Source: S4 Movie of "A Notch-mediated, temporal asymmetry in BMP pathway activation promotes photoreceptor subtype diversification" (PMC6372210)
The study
The authors follow how pineal progenitors in zebrafish embryos give rise to photoreceptors and projection neurons, and test what Notch and BMP signalling do in this, using transgenic lines, heat shock and live lineage tracing.

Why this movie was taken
It is one of the confocal time-lapses used to track single pineal cells and their daughters. The embryo carries Tg(hsp70l:dnXla.Rbpj-MYC), which makes a dominant-negative Rbpj after heat shock (here at 14 hpf) and so lowers Notch activity. Gray: nuclei, Histone2B:RFP from mRNA injected at the one-cell stage. Green: BMPRE-AAV.Mlp:EGFP, a reporter of BMP pathway activation. Black dots appear to mark the tracked cells. Single panel; one plane per time point was picked from a z-stack. Stacks were taken every 8 min for the first 16 h, then every 15 min; which part this clip covers is not stated. No clock or scale bar is visible in the frames supplied.

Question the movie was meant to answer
When Notch activity is lowered, when does the BMP reporter become detectable in a tracked cell lineage, relative to division and between sister cells?

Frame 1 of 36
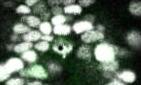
The pineal gland forms in the roof of the zebrafish diencephalon, where progenitors divide and their daughters become photoreceptors or projection neurons. BMP ligands activate receptors that phosphorylate Smad1/5/9, which enters the nucleus with Smad4 and here drives EGFP from BMP response elements. Notch signals between touching cells: its cleaved intracellular domain joins Rbpj to switch on target genes. Dominant-negative Rbpj should block that step, so the experiment asks whether a lineage with low Notch activity turns on BMP signalling, and whether it does so before or after division and in one sister or both. EGFP must be made and must mature, so its appearance lags pathway activation; being stable, it can also pass to daughters at division.

At the start, the marked progenitor is probably already in mitosis: her chromatin is a ragged bar with one arm sticking out, as in prometaphase or metaphase with a chromosome not yet aligned, though the marker hides part of it. A dome of weak EGFP lies directly against the bar, about two and a half times the tint of the nuclei on her outer side and nearly as strong as in one unmarked reporter-positive cell. It is best read as her own rounded cytoplasm, so some BMP output may precede division, but a fainter haze in the tissue beneath means neighbours may contribute. Most surrounding nuclei are smooth ovals, consistent with interphase; their differing brightness probably reflects unequal H2B:RFP inheritance and depth.

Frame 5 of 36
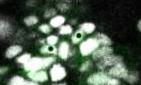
The marked progenitor has divided, and its two daughters are the lineage now being followed. The mother's ragged chromatin bar gave way to two smaller, separate nuclei within a single frame step, which confirms that she was in mitosis, although anaphase itself fell between time points. The sisters first stay close, then move apart until other nuclei lie between them, probably through crowding and rearrangement in the epithelium, though a shift of the chosen plane may contribute.

Both sisters carry a faint EGFP tint over and around their nuclei from the first time point after division, about twice that of nuclei farther out, and it is slightly clearer now and similar in the two. Inheritance of the mother's weak reporter explains such an early, shared tint most simply, with new BMP output in both cells possibly adding to it. Glow from neighbours remains possible, because colour is resolved no finer than about one nucleus. So far nothing suggests that only one sister responds, as would be expected of a Notch-biased asymmetric choice.

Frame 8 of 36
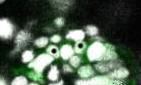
Both sisters stay in interphase and keep a similar, weak reporter signal in their nuclei, so BMP output still does not clearly separate them. Their nuclei are now smooth and rounded, with one large nucleus remaining between them, and they have stopped drifting apart. The nuclei on their outer side thin out over these time points, so the sisters come to lie nearer the group's outer surface in the chosen plane, through cell movement or a changing section.

EGFP strengthens in the cytoplasm between the nuclei, most clearly beside and beneath the sister nearer the large bright nucleus, where it reaches about one and a half times the level beneath the other. This could be that sister's own cytoplasm, since EGFP is not confined to nuclei, but a neighbour's cell body could equally fill the gap. With no membrane label, an early lead by this sister remains a guess. The broader rise probably reflects EGFP accumulating in several cells, though plane choice contributes.

An unmarked cell below them has jagged, then star-shaped chromatin that becomes a narrower bar within a reporter-poor cytoplasm. It is probably a mitotic cell, perhaps reaching metaphase with little BMP output, but no chromosome separation is visible.

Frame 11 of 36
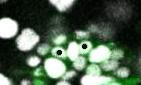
The two sisters remain in interphase with similar, low BMP output, and neither has taken a lasting lead. At the start of this interval most nuclei that covered them on the outer side drop out in one step and large bright nuclei, probably skin cells, appear beyond, so the sisters now lie on the group's outer edge. So abrupt a change is more likely a new plane or depth than cell movement. The sisters stay about the same distance apart with the same bright neighbour between them. EGFP beside the sister nearer the large bright nucleus stops building, while that around the other rises by about a third and draws level, which weakens the idea that one was ahead without showing whose cytoplasm it is. Unmarked cells at the lower edge hold much more reporter, so the reporter can show stronger output than either sister does.

The large nucleus beneath the other sister changes from elongated to angular, then lobed, then broadly rounded. It is probably being deformed by crowding or cut at different levels, though rounding before mitosis is possible; no condensed chromosomes are visible. The suspected mitotic cell is lost at the next time point, and the small nuclei near its position cannot be confirmed as its daughters.

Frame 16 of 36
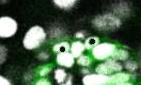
BMP output is rising across this group of pineal cells, and the two sisters share it at a low level, with a modest difference between them. EGFP fills more of the cytoplasm around them and forms a faint, continuous rim along the group's outer edge. That rim persists through most of the interval, so it probably reflects new reporter accumulating, although overlapping cell bodies prevent assigning it to either sister. The EGFP patch beside and beneath the sister nearer the large bright nucleus returns and nearly doubles, to well above that beneath her sibling, and in the last three time points her nucleus also reads somewhat greener. She may therefore be ahead for a while, though the patch could belong to the bright nucleus's cell. EGFP also spreads and brightens in unmarked cells at the lower flanks, which may have received BMP earlier or respond more strongly; lowered Notch alone need not make every cell respond at once.

Both sisters remain undivided. The large nucleus beneath one of them becomes bean-shaped and bilobed, then compact again without splitting, which weakens the idea that it was rounding for mitosis and favours deformation by crowding, or a changing plane. Below it, clumped chromatin in a reporter-poor area could be mitotic or dying; no separation is visible.

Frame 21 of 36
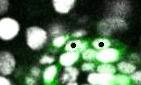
BMP output keeps rising in the pineal group, and the two sisters again share in it about equally. The EGFP patch beside the farther-flank sister stays strong at first, then fades by about a quarter, while signal around the other rises, so the first one's earlier lead in both nucleus and surroundings is gone by the end. EGFP now forms a stronger rim around both nuclei and fills more of the cytoplasm beside them. A gain in both fits a late, shared response when Notch is lowered, though overlapping cell bodies still leave some of this signal unassigned. The unmarked nuclei beneath the farther-flank sister also sit in more EGFP, so the rise is not confined to this lineage.

Both sisters remain in interphase. A nucleus appears beside one sister on her outer flank, first small and faint, then larger, without preceding condensed chromatin; it is probably a neighbour entering the plane, not her daughter. The bright nucleus between the sisters disappears only at the end, leaving a weaker EGFP-tinted area, so it probably left the plane. Below, the chromatin clumps give way to a larger, mottled nucleus, so neither mitosis nor death is established there.

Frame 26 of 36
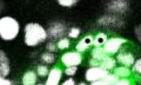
The two sisters have come back together along the outer edge of the pineal group, and BMP output continues to rise around both. Their separation falls by about half, mostly because one sister slides past the bright nucleus beneath her, which barely moves. Large nuclei outside the group also stay put, so whole-embryo drift does not explain this. Her nucleus ends up tapered, and the bright nucleus beside the other sister becomes wedge-shaped, probably squeezed as cells rearrange.

EGFP forms a broader shared cap over the sisters, with no lasting lead in either. This strengthens the case for a late rise in both daughters, well after division, though their cytoplasms cannot be separated. A stronger EGFP patch builds up on the flank between unmarked cells, so output still varies locally.

Below, the mottled, reporter-poor nucleus resolves into two bodies; overlapping nuclei could explain this as well as division. The lower body looks jagged where it reaches the edge of view at the end.

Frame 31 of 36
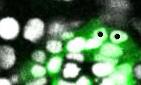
The two sisters travel together along the outer edge of the pineal group while BMP output keeps building around both. Large nuclei outside the group mostly hold still, so the sisters are moving relative to surrounding tissue. The wedge-shaped neighbour that flanked one sister probably ends up beneath her, dimmer and rounder, meaning the cells changed places. A second, bright wedge-shaped nucleus emerges beneath the inner sister, first as a tail and then as a separate body. The sisters' spacing widens and partly closes, but they stay side by side and undivided. EGFP now forms a thicker cap above and between them, reaching the far flank. The inner sister's nucleus reads about a third greener in the last two time points, too briefly to call a lead. This still favours a late, shared rise, though the cap cannot be split between them.

On the opposite flank, the strong EGFP patch becomes a rim around a nucleus that shortens from rod to oval, so the patch was probably that cell's cytoplasm.

Below, two reporter-poor nuclei persist. The upper is smooth and flattened, as if squeezed. The lower throws out a bright arm, then stays lobed and spiky within a rounding dark surround, so it may be in mitosis, though there is no plate or separation. Their mismatched shapes argue against recent daughters, and low BMP output persists locally.

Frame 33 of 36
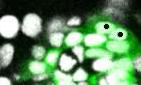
The sisters still share a BMP response: EGFP tints both nuclei and the cap around them, and the inner sister's brief excess passes to the outer sister and then evens out, so neither has a lasting lead. Their nuclei close the gap and then press together obliquely as the inner sister slides outward over the bright wedge-shaped neighbour beneath her, which becomes oval and separates from her. The large nuclei outside the group shift slightly outward too, so only part of this is her own movement. The two tinted nuclei beneath them become longer and lie nearly parallel, probably because cells pack into layers along the edge. Neither sister shows condensed chromatin.

Below, the jagged reporter-poor nucleus sits inside a rounded dark halo, probably its own EGFP-poor cytoplasm. It smooths, then becomes notched and angular again. Together with its earlier arm and lobes this fits a rounded cell in early mitosis, but no plate or separation is visible. Its flattened neighbour becomes a wedge around it, which shows that its shape is not fixed and favours crowding.

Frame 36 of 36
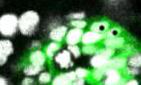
BMP output is now plain in both sisters: EGFP tints both nuclei at roughly two to three times the level seen soon after their birth, and the cap around them is brightest and most continuous at the last time point. The sister on the outer flank reads about a third to a half greener in the last two time points, but the excess has switched between them before, so this is not a settled difference. The sisters press together again, then part slightly with EGFP between them, and neither divides again. In this lineage, then, clear reporter builds up in both daughters well after division. In the study's companion wild-type movie, one sister turns on far ahead of the other, so the shared rise here fits loss of a Notch-dependent difference; but that is one lineage of each kind, and EGFP lag plus the faint tint present from the start leave the onset of signalling uncertain.

Below, the reporter-poor cell now looks more like a mitotic one. Its chromatin turns polygonal, throws out a bright arm, then forms a knobbly rosette with a small separate piece, all inside the same rounded dark cytoplasm. This suggests prometaphase, probably prolonged, since no plate or separation follows; early death remains possible. Its wedge-shaped neighbour stays smooth, as expected of a squeezed interphase nucleus.

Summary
In this system, BMP receptors signal through Smads to switch on EGFP, while Rbpj relays Notch signals between touching cells; the dominant-negative form should weaken that relay. Only frame numbers are available: the clip spans about 4.7 h at 8 min per frame or 8.75 h at 15 min. At frame 1 the marked progenitor was probably already in mitosis, with weak reporter in a dome against her chromatin. By frame 2 she had divided, and both daughters carried a faint tint, about twice that of nuclei farther out. By frame 8 they were interphase cells separated by a neighbour. Their reporter stayed low through frame 11, and from frame 9 they lay at the outer edge of the group in view. EGFP then rose around both sisters and in surrounding cells; one sister read modestly ahead around frames 14–18, but they were level by frame 21. By frame 26 the sisters had come back together, and by frames 31–36 they lay in a thick EGFP cap, both nuclei clearly tinted. Neither divided again. Output stayed uneven elsewhere, including one reporter-poor cell with mitotic-looking chromatin from about frame 26 to the end.

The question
Partly answered. With Notch activity lowered, weak reporter is probably detectable in the mother at division and is present in both daughters straight afterwards. It becomes plain in both only well after division: weak in frames 2–11, rising around both by frame 21, and clear in frames 31–36. Small leads pass from one sister to the other and none lasts. In the companion wild-type movie (S3), the sisters show no reporter above background for about 30 frames after division; then one turns on and leads about two- to four-fold for some 20 frames before the other catches up. The contrast fits a shared response when Notch is low. The onset is still uncertain: the early tint could be inherited protein, early response or glow from neighbours, EGFP lags signalling, and the two movies may differ in age and display scaling. Cytoplasms overlap in a single plane, so the cap cannot be divided between the sisters. One lineage of each kind cannot show that lowered Notch caused the symmetry.

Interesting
1. Sisters separate and reunite. A neighbour lies between them from frame 5 to frame 20, yet they are adjacent by frame 26. This could be chance mixing or selective adhesion. The movement is fairly certain, its cause unknown. Membrane labelling and tracking of many sister and non-sister pairs would test whether sisters rejoin more than expected.

2. Low reporter around a mitotic-like cell. Its chromatin stays jagged for about ten frames, at least 80 min, in a dark surround, and another such cell appears at frames 4–8. BMP output may be lower in cycling cells, although the marked mother seemed to carry some reporter in mitosis; or part of the dark space may be a lumen beside which progenitors divide. Confidence is low. Phospho-histone H3, phospho-Smad1/5/9 and apical-marker staining would separate these.

3. Strong reporter along the outer edge. The cap there thickens while some inner cells stay dim, perhaps because ligand comes from outside or cells there differentiate earlier. The pattern is moderately sure, though other cells deeper in the group are also bright. Three-dimensional phospho-Smad maps and BMP ligand in situ hybridisation would test it.

